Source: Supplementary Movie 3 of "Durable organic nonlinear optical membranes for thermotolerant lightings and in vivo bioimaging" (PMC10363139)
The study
The authors electrospin fibres of an orange-emitting organic dye, DAST, held in a crosslinked cyclodextrin (HPβCD), a cyclic sugar. They measure the optical properties and stability of the material, and test it as a stain for live bacteria under one-photon and two-photon excitation.

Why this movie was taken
It is the one-photon fluorescence recording in a set of three of live Escherichia coli (BNCC133264) incubated with the fibres; the others are bright-field and 1000 nm two-photon excitation. Bacteria were grown in LB medium at 37 °C, about 5 mg of fibres was added per 10 mL, and supernatant was sampled for confocal microscopy (Zeiss LSM 880). Single panel, labelled 488 nm excitation. Green is a pseudo-colour for DAST@HPβCD emission (collected at 550–600 nm), not the real colour. Scale bar 2 µm. The frame interval and total duration are not stated, and the incubation time for this movie is not given explicitly (samples were taken at 8, 24 and 96 h).

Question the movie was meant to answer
Under 488 nm excitation, where is the fibre-derived fluorescence in the live sample, and how do the fluorescent objects look and behave over time?

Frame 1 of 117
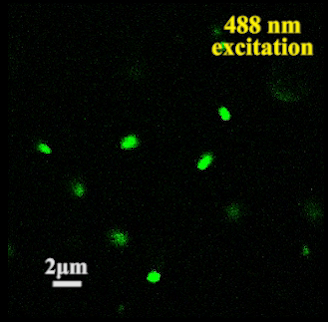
The system is a suspension of live *Escherichia coli*, each a rod enclosed by an inner membrane, a thin wall and a negatively charged outer membrane. Fibres in the culture are the source of DAST, a positively charged styryl dye held in crosslinked HPβCD. Similar crosslinked HPβCD fibres without dye stay insoluble in water for at least a day (PMC5547107), so the dye may leach out or travel on shed fragments, which this movie cannot show. Cationic dyes often bind bacterial envelopes. The membrane potential is commonly assumed to draw them into the cytoplasm, but for one cationic carbocyanine in *E. coli*, transporters and ATP mattered more (PMC6704527). Styryl dyes often brighten when a crowded site restricts their twisting, and DAST probably does too.

At the start, the dye signal is concentrated in discrete bodies while the surrounding medium stays almost dark, so dye left in solution is either scarce or poorly emissive. Several bodies are short rods, roughly 1–1.3 µm long and under 1 µm wide, which fits small, non-elongated *E. coli* or rods seen tilted, though dye-rich fibre fragments cannot be excluded. The brightest look filled rather than rimmed, but near-saturated signal at this resolution cannot separate envelope from cytoplasm. Fainter, blurred bodies and a diffuse arc probably lie above or below the focal plane, as expected for suspended cells, although weaker dye loading is possible. One frame cannot show motility, and staining alone does not prove viability.

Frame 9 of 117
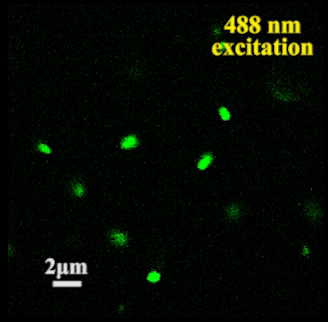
The labelled bodies did not visibly move, turn, grow or change in dye signal over this interval, but this says little about the bacteria. The ragged edges and grainy texture of even the faint bodies recur almost unchanged, so these video frames probably repeat a single confocal scan, and the stillness cannot be read as lost motility or firm attachment.

If real time did pass, the result would be informative. A free micron-sized rod in water typically diffuses by roughly a micrometre within a second or so and also rotates, even without working flagella. Fixed positions and orientations would then point to cells held against the glass or in a viscous matrix. Likewise, the unchanged DAST signal cannot yet be taken as stable dye retention or resistance to bleaching. The next fresh scan will be the first real test of behaviour.

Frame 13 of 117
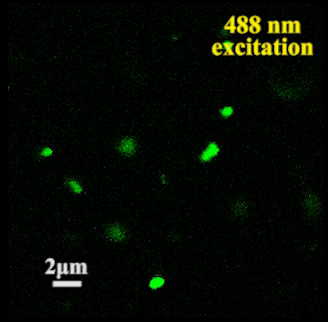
The labelled bodies are jostling and tumbling in fluid, so this fresh scan supports the earlier suspicion of repeated frames and rules out firm attachment for most of them. Recognisable bodies have shifted roughly 0.2–0.7 µm in differing directions, which fits Brownian motion better than bulk flow. None shows a clear swimming run, but the unknown frame interval and the chance that fast swimmers left the field mean motility remains open. Free rods this size would diffuse that far in water within a fraction of a second.

Rods also seem to tilt: the two upper bright bodies at either side look shorter, while the central-right one looks longer, too soon for growth if the interval is that brief. One bright body has blurred and dimmed as a neighbouring dim one sharpened into a rod. These opposite changes probably reflect drift through the focal plane rather than bleaching or dye exchange. The DAST signal travels with each body, as expected for bound or internalised dye, though drifting fibre fragments could do the same.

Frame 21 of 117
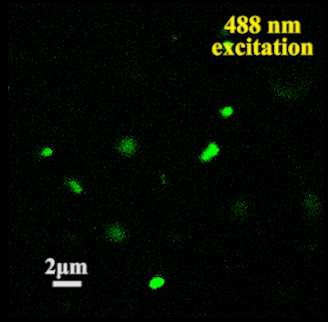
The labelled bodies show no new behaviour: each keeps its position, tilt and DAST signal, and even the grain within the faint bodies recurs. This is almost certainly the same scan held on screen, so it adds no evidence about cell arrest, dye retention or bleaching.

The held scan does still say something about motion. A confocal beam builds each body line by line, so a rod moving quickly during its own scan would usually come out sheared, stretched or broken. The brightest bodies instead have compact, coherent outlines, so they probably moved little while the beam crossed them, which fits slow Brownian drift between scans. Swimming *E. coli* typically cover about 20 µm per second, roughly the width of this field, so a swimmer could cross between scans unseen. The small, broken faint body near the centre could be a moving cell, but weak signal or debris explains it equally well.

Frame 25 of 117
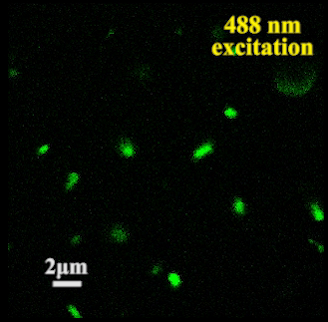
The labelled bodies are still tumbling and drifting in three dimensions, and several have come into focus. Two faint blurs, one below the central-right rod and one at the field's right edge, have sharpened into bright, elongated bodies within about 0.1 and 0.8 µm of their former centres, while another rod has appeared near the bottom edge. Movement into the focal plane explains this more simply than sudden DAST uptake, because blur shrinks as signal rises. It also supports the earlier reading that these two blurs were defocused bodies, not poorly stained ones.

The lower of the two left-hand rods has swung its long axis to the opposite slant, and the central-right rod has flattened its tilt. Most shifts are about 0.2–0.6 µm in differing directions, again fitting Brownian motion. The lowest bright body may have moved about 1.3 µm, but the dim body now beside it could be the original, so this is not evidence of swimming. The fuller faint arc, about 2.7 µm across, is probably a defocused halo, although a dye-coated vesicle or droplet remains possible.

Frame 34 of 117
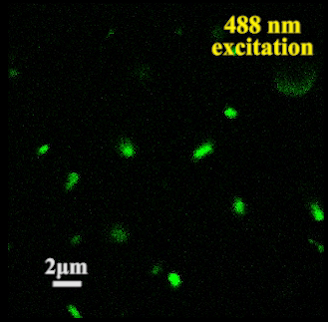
The labelled bodies showed no new movement, growth or dye exchange: the same scan is almost certainly still on screen, so the interval says nothing about cell arrest or dye retention.

The held scan does show how DAST is distributed. The central-right rod, about 1.3 µm long and 0.6 µm wide at half its peak signal, is filled along its length with no dark mid-cell gap, so it gives no sign of a completed division, though blur and near-saturation could hide a thin septum. The body to its left has one bright, compact end fading into a diffuse one, which fits a tilted rod with only one end in focus; uneven dye binding is a less likely alternative. Envelope and cytoplasmic staining remain unresolved, because blur from the envelope could fill so narrow a cell.

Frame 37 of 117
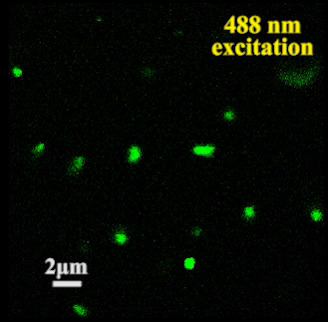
The labelled bodies are again diffusing and turning freely in three dimensions. The central-right rod has swung about 30° to lie nearly flat while its centre barely moved, which fits thermal rotation better than swimming or flow. The right-edge body and the lowest bright body have shortened to nearly round outlines about 0.7–0.8 µm across, close to the width of *E. coli*. They are probably rods tipped end-on, since cells would not shrink and round up so abruptly.

The lower-left blur has gained a compact bright core as two left-hand rods and the upper-right body dimmed. These opposite changes again favour movement through focus over shared DAST uptake or bleaching. Most matched shifts are about 0.2–1.2 µm in mixed directions. The lowest body may have moved about 1.5 µm, but its changed outline leaves its identity uncertain, so motility remains unproven. The diffuse arc has shifted and become shallower and weaker, so it too is probably a drifting, defocused object.

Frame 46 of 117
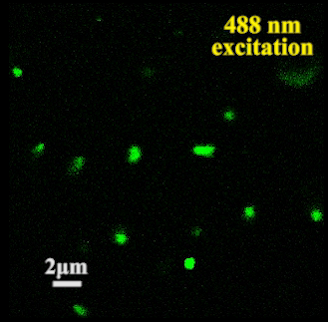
The labelled bodies did not visibly move, turn, grow or exchange dye. The same scan is almost certainly still held on screen, so this stillness is not evidence of cell arrest, attachment or stable DAST retention.

The held scan does show that the bodies are dispersed: the clearly labelled ones lie singly, about 2 µm or more from their nearest labelled neighbour, with no clumps or chains. *E. coli* in suspension usually stay apart partly because their negatively charged lipopolysaccharide surfaces repel one another, and heavy loading with a cation can neutralise that charge and make cells aggregate. The bound DAST therefore probably leaves enough surface charge, or the cells are simply too dilute to meet often. Unlabelled cells would be invisible here, so neither the true spacing nor the stained fraction can be judged without the bright-field view.

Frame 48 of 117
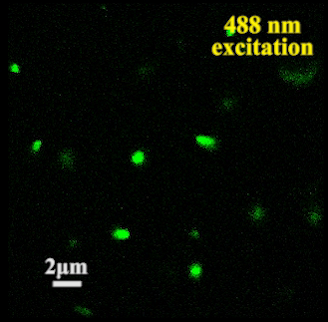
The labelled bodies keep diffusing and tumbling, and this scan strengthens the view that the round ones are rods seen partly end-on. The lower-left body has changed from a round core with a hazy tail to a horizontal rod about 1.1–1.2 µm long while its centre moved only about 0.25 µm, so it probably tipped into the focal plane. The central body has done the reverse, rounding to about 0.9 µm. The central-right rod has tilted about 15°, and one end now fades, probably because it dips out of focus.

Most matched bodies moved about 0.2–0.8 µm in mixed directions. For a rod this size in water, shifts and turns of this scale can arise together in a few tenths of a second from thermal motion alone, without flagella. Four or five bodies dimmed, mostly spreading, as others sharpened, again arguing against general bleaching. A bright spot has reappeared beside the label, where glimpses were seen in the first three scans but not the last, so a body has probably come back into focus or out from behind the text. The diffuse arc hardly moved, which fits a larger or loosely attached object.

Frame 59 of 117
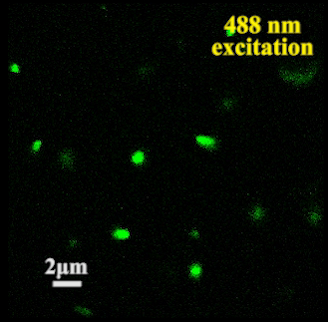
The labelled bodies did not visibly move, turn, grow or exchange dye. Even the grain of the faintest ones recurs, so the same scan is almost certainly still held and the stillness says nothing about cell arrest or dye retention.

The rhythm of the movie is more useful. Fresh scans have arrived about every 12 video frames, so if playback is near real time, which is not stated, they are probably about half a second apart. Thermal diffusion alone would carry a free rod roughly 0.5–1 µm in that time, close to the shifts seen so far, whereas a vigorous *E. coli* swimmer would cover nearly 10 µm.

On that assumption, the bodies that could be followed are not swimming. They could be non-flagellated or stationary-phase cells, or cells whose proton motive force, which drives the flagellar motor, has been weakened by the cationic dye. They could also be inert fibre fragments, and Brownian motion cannot tell live from dead.

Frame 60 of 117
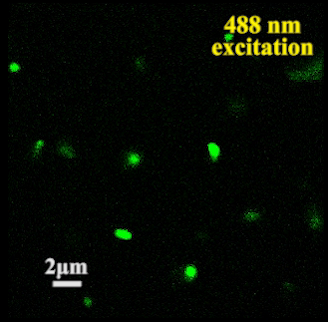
The labelled bodies are diffusing and tumbling again in a fresh scan, and the central-right rod shows the strongest turn. Its long axis has swung about 50–60°, from nearly flat to steep, while its centre moved about 0.8 µm. Thermal rotation could probably turn a rod this short that far in about half a second. A flagellar tumble is possible, but no swimming run accompanies it. Its tapered end may be dipping out of focus, or the rod turned while being scanned.

The lower-left rod has sharpened into a clean, rounded-ended outline, about 1.2 by 0.7 µm, with almost no drift. That shape suits a small *E. coli* better than a broken fibre fragment, though it is not proof. The central body has dimmed and spread as this rod sharpened, again favouring focus changes over DAST loss.

The diffuse arc has shifted about 0.7 µm, mostly toward the right edge, which weakens my earlier suggestion that it was loosely attached. It now looks wedge-shaped partly because the edge of the field cuts it off, so its real shape may not have changed.

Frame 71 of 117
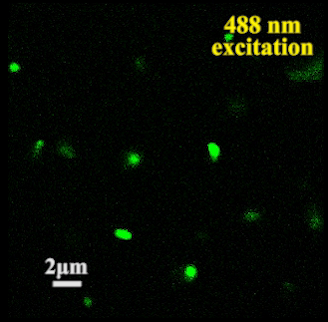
The labelled bodies did not visibly move, turn, grow or exchange dye. The same scan is almost certainly still held on screen, so the stillness says nothing about cell arrest or DAST retention.

The size of the sharpest rod does hint at the cells' growth state. The lower-left rod, at about 1.2 by 0.7 µm with both ends in focus, probably lies nearly flat, so tilt should shorten it little. *E. coli* growing fast in LB are typically 2–4 µm long and close to 1 µm wide. When nutrients run out, they keep dividing while adding little mass and become short, narrow rods, as might be expected 8 h or more into culture. Even so, *E. coli* of another strain in two-day stationary phase averaged about 2.6 µm (PMC7298701), so this body would be a very short cell. Fluorescence edges can understate the true length, some hidden tilt may remain, and growth slowed by the dye or a short fibre fragment could look the same. One rod cannot stand for the population.

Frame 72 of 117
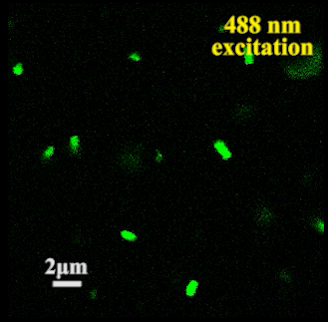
The labelled bodies are diffusing and tumbling again in a fresh scan, which supports the idea that their round outlines are rods seen end-on. The lowest body has opened from a round profile into a blunt-ended rod about 1.1 by 0.7 µm while moving about 1.1 µm, a large but plausible thermal step. Its size matches the lower-left rod, so two bodies now fit small *E. coli*, although fibre pieces remain possible. The central-right rod has turned and its tapered end has filled in to give about 1.5 µm, so that end was probably out of focus.

The central body has spread into a broad, faint halo as the upper-middle body and one left-hand rod sharpened, again fitting motion through focus rather than DAST transfer.

Most matched bodies moved 0.2–1 µm, more often rightward than leftward, so a weak fluid drift may accompany Brownian motion. None shows a clear swimming run.

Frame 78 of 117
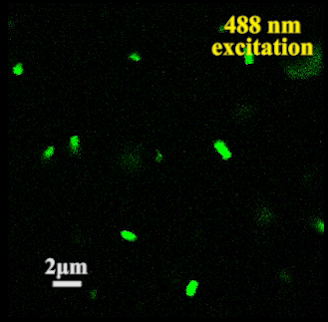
The labelled bodies did not visibly move, turn, grow or exchange dye. The same scan is almost certainly still held on screen, so the stillness is not evidence of cell arrest or stable DAST retention.

The filled signal in the in-focus rods does raise the question of what actually enters a cell. Porins in the *E. coli* outer membrane generally pass small polar solutes up to about 600 Da. The DAST cation, at about 240 Da, could fit through, whereas HPβCD exceeds 1,000 Da and its crosslinked form is larger still. If these rods are cells, the dye probably leaves its sugar carrier at or before the envelope, and the emission reports where DAST is, not where the cyclodextrin went. Carrier stuck to the cell surface with dye still inside it would also give bright rods, and this movie cannot separate the two.

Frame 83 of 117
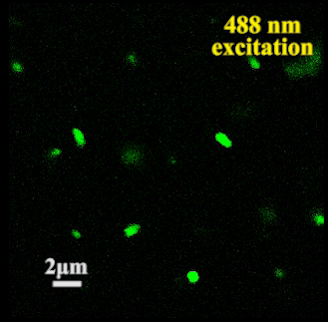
The labelled bodies are again diffusing and tumbling in a fresh scan, and the lowest one gives the clearest sign yet of a rod tipping end-on. It was round, opened into a rod in the previous scan, and has now closed to a disc about 0.8 µm across while moving about 0.8 µm. Such reversible rounding at a nearly constant width fits rotation, not shrinkage or loss of the cell wall. The lower-left rod has swung its axis about 50° while moving about 0.5 µm, and its ragged ends may mean it turned while being scanned.

A small body has reappeared left of this rod, close to where a dim one showed in the scans at frames 25 and 48, so it has probably come back into focus. Another, near the scale bar, has vanished. A swimmer crossing the roughly 4 µm between them cannot be excluded, but the repeated sightings make it less likely.

The rightward bias has gone, but 10 of 13 matched bodies shifted toward the top of the field, by about 0.24 µm on average. A weak shared movement may therefore persist beneath the Brownian motion with a changing direction, as slow flow or stage movement could give.

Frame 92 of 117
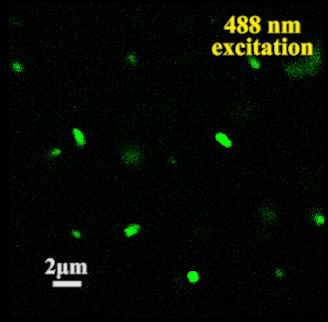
The labelled bodies did not visibly move, turn, grow or exchange dye; even the grain of the faint central halo recurs. The same scan is almost certainly still held on screen, so the stillness is not evidence of cell arrest or DAST retention.

The held scan does show that focus alone may not explain every weak body. Defocus spreads signal, as in the central halo, about 1.2–1.5 µm across, yet the body that has reappeared left of the lower-left rod is both dimmer than the rods and compact, about 0.6 by 0.4 µm. It could be the tip of a steeply tilted rod grazing the focal plane, or a rod that moved out of the beam's path partway through its scan. A short fibre fragment or cell debris would also fit. Outer-membrane vesicles shed by *E. coli* are usually under 0.25 µm, so a single one is less likely. Not every labelled object should therefore be counted as a whole bacterium.

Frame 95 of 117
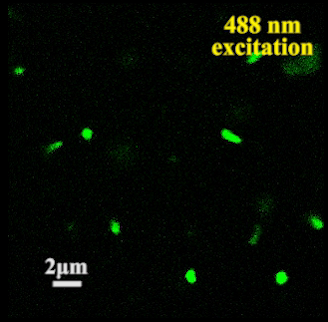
The labelled bodies are diffusing and tumbling again in a fresh scan, and a second rod now shows the rounding seen in the lowest body. The upper of the two left-hand rods has closed to a disc about 0.8 µm across while moving about 0.6 µm, so it probably tipped end-on. The central-right rod has flattened its tilt and now shows about 1.5 µm of its length. The lower-left rod, which had barely travelled until now, has moved about 1.2 µm sideways and turned upright. That is its largest step, still plausible for thermal motion and unlike a body held on a short tether.

The dim, compact body left of the lower-left rod has nearly vanished, which makes a rod tip leaving the focal plane somewhat more likely than I suggested, though a drifting fragment could do the same. Conversely, a dim spot near the lower right has become a bright disc almost in place, probably by entering focus, since abrupt DAST uptake by one body is unlikely.

A faint, curved body, about 1.4 µm long, has appeared below the right-hand halo. *E. coli* are normally straight, so it may be a rod turning during its scan, or a fibre fragment. None shows a clear swimming run.

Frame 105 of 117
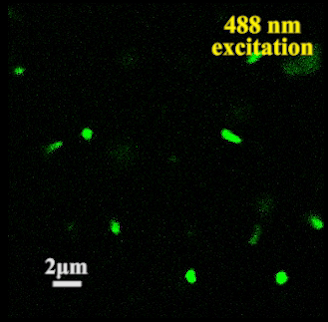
The labelled bodies did not visibly move, turn, grow or exchange dye. The same scan is almost certainly still on screen, so the stillness is not evidence of cell arrest or attachment.

Across the fresh scans so far, however, the central-right rod has kept a strong DAST signal, and the medium beside it is still nearly dark. The dye therefore probably leaves this body slowly compared with the time recorded. If the rod is a cell, the membrane potential could hold the cation inside, or DAST could bind anionic lipids, lipopolysaccharide or nucleic acids. Only the first would need an energised cell, so retention alone does not show that the cell is alive. Near-saturated signal could also hide moderate leakage or bleaching, and a dye-rich fibre fragment would stay bright too.

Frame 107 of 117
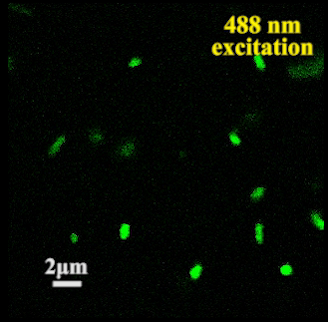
The labelled bodies are diffusing and tumbling in a fresh scan, and the curved body now looks like an ordinary rod. It has become straight, upright and brighter, about 1.5 by 0.6 µm, after moving only about 0.3 µm, so its bend probably came from turning during its scan or from partial defocus. That makes the curved fibre fragment I suggested less likely. A short rod now lies about 1 µm from the halo that was above it, and is probably that body come into focus, while the upper left-hand disc has blurred to a faint haze. These opposite changes again fit focus, not DAST exchange. The central-right rod has shortened to about 0.9–1 µm with one hazy end, probably by tipping. The dim, compact body left of the lower-left rod is visible again, as a rod re-entering focus would be.

Most matched bodies, including the diffuse arc, shifted rightward, by about 0.2 µm on average, with mixed vertical steps. This shared component is again small beside the individual steps, and fits weak flow or stage movement. None shows a clear swimming run.

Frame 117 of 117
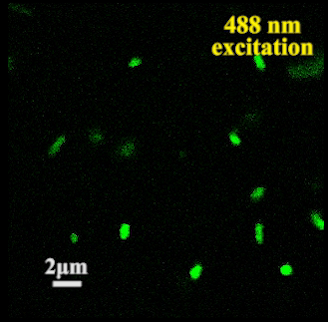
The labelled bodies did not visibly move, turn, grow or exchange dye. The same scan is almost certainly held to the end, so it adds no further test of drift. Across the earlier scans, however, matched bodies shared a small shift toward the upper right, averaging about 0.15 µm per scan beneath individual steps of about 0.5 µm. A weak flow or stage movement therefore probably lies beneath the Brownian motion.

The movie holds only ten distinct scans, probably around five seconds of life if playback is near real time. *E. coli* need about 20 minutes to double even in rich medium, so the absence of growth or division says nothing about dye toxicity. The slow dye loss I inferred for the central-right rod likewise means retention over seconds only.

Within that limit, DAST emission sits in dispersed, mostly rod-like bodies that keep the dye as they diffuse and tumble, while the medium stays nearly dark. Small, non-swimming *E. coli* fit best. Whether the dye lies in the envelope or cytoplasm, and whether the cells are alive, remains open. Bright-field images of this same field would test cell identity, and collapsing the membrane potential would help test whether it holds the dye.

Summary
DAST, a cationic dye supplied by crosslinked HPβCD fibres, gives emission from discrete, mostly rod-like bodies that are probably small *E. coli*. In related dyes, anionic envelopes, nucleic acids and membrane potential can favour uptake, and restricted twisting favours emission; DAST may behave similarly. For one other cationic dye in *E. coli*, transporters mattered more than the potential (PMC6704527).

At frame 1 the bodies were already labelled and the medium was nearly dark. Fresh scans appeared every 11–12 frames, with repeats between, so the movie holds ten moments, perhaps five seconds if playback is near real time. Between scans, bodies usually shifted 0.2–1.2 µm and turned freely: the central-right rod swung 50–60° by frame 60, and the lowest body opened into a rod at frame 72 and rounded again at frame 83. Bodies brightened or dimmed as they sharpened or blurred, which fits movement through focus; the total signal did not fall, so general bleaching was not evident. By frame 117 many remained bright. No growth, division or clear swimming run was seen, but the recording is too short to judge growth.

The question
The movie answers partly. Frames 1, 34, 60, 83 and 117 clearly show the fluorescence in dispersed, micron-sized bodies, with little in the medium. Frames 60 and 117 show rods about 1.1–1.5 µm long and 0.6–0.7 µm wide, apparently filled with signal. Frames 48, 60, 72 and 83 show them tumbling and tipping, mostly as Brownian motion predicts, and carrying their dye. A small shared shift, about 0.15 µm per scan averaged over the movie, points to weak flow or stage movement beneath that motion. The companion bright-field movie does not match these bodies, but it shows similar dispersed rods tumbling, some about 1.9 µm long, which supports cells. It also shows small specks and one thin, straight object over 3 µm long, so not every object is a typical single cell. This movie cannot separate envelope from cytoplasm, prove that every body is a bacterium, or show viability. Unlabelled cells are invisible, so the stained fraction is unknown.

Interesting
Some rods turn without ending far away, but this probably needs no tether. Between frames 1 and 117 the lower-left body ended only about 0.6 µm from its start and the central body about 0.5 µm, while the central-right rod ended about 2.6 µm away, partly along the shared shift. The lower-left body also jumped about 1.2 µm by frame 95. Random steps of about 0.5 µm can give such near-returns by chance. Confidence is moderate; fast time-stamped tracking, repeated with non-flagellated mutants, would test it.

The rods are short and narrow, even beside the 2.6 µm average reported for another *E. coli* strain in stationary phase (PMC7298701). Tilt, partial focus or true small size could explain this, and growth slowed by DAST could look the same. Confidence is moderate in the size of the clearest rods, low in the cause. Matched bright-field lengths with and without dye, plus growth curves, would separate these.

A diffuse arc, about 2.7 µm across at frame 34, persists throughout and drifts about 2.5 µm toward the upper right, where the field's edge cuts it off. It could be a dye-coated vesicle, droplet or swollen fibre remnant, or a defocused halo. Confidence is low; a focus series and a cell-free fibre control would help identify it.

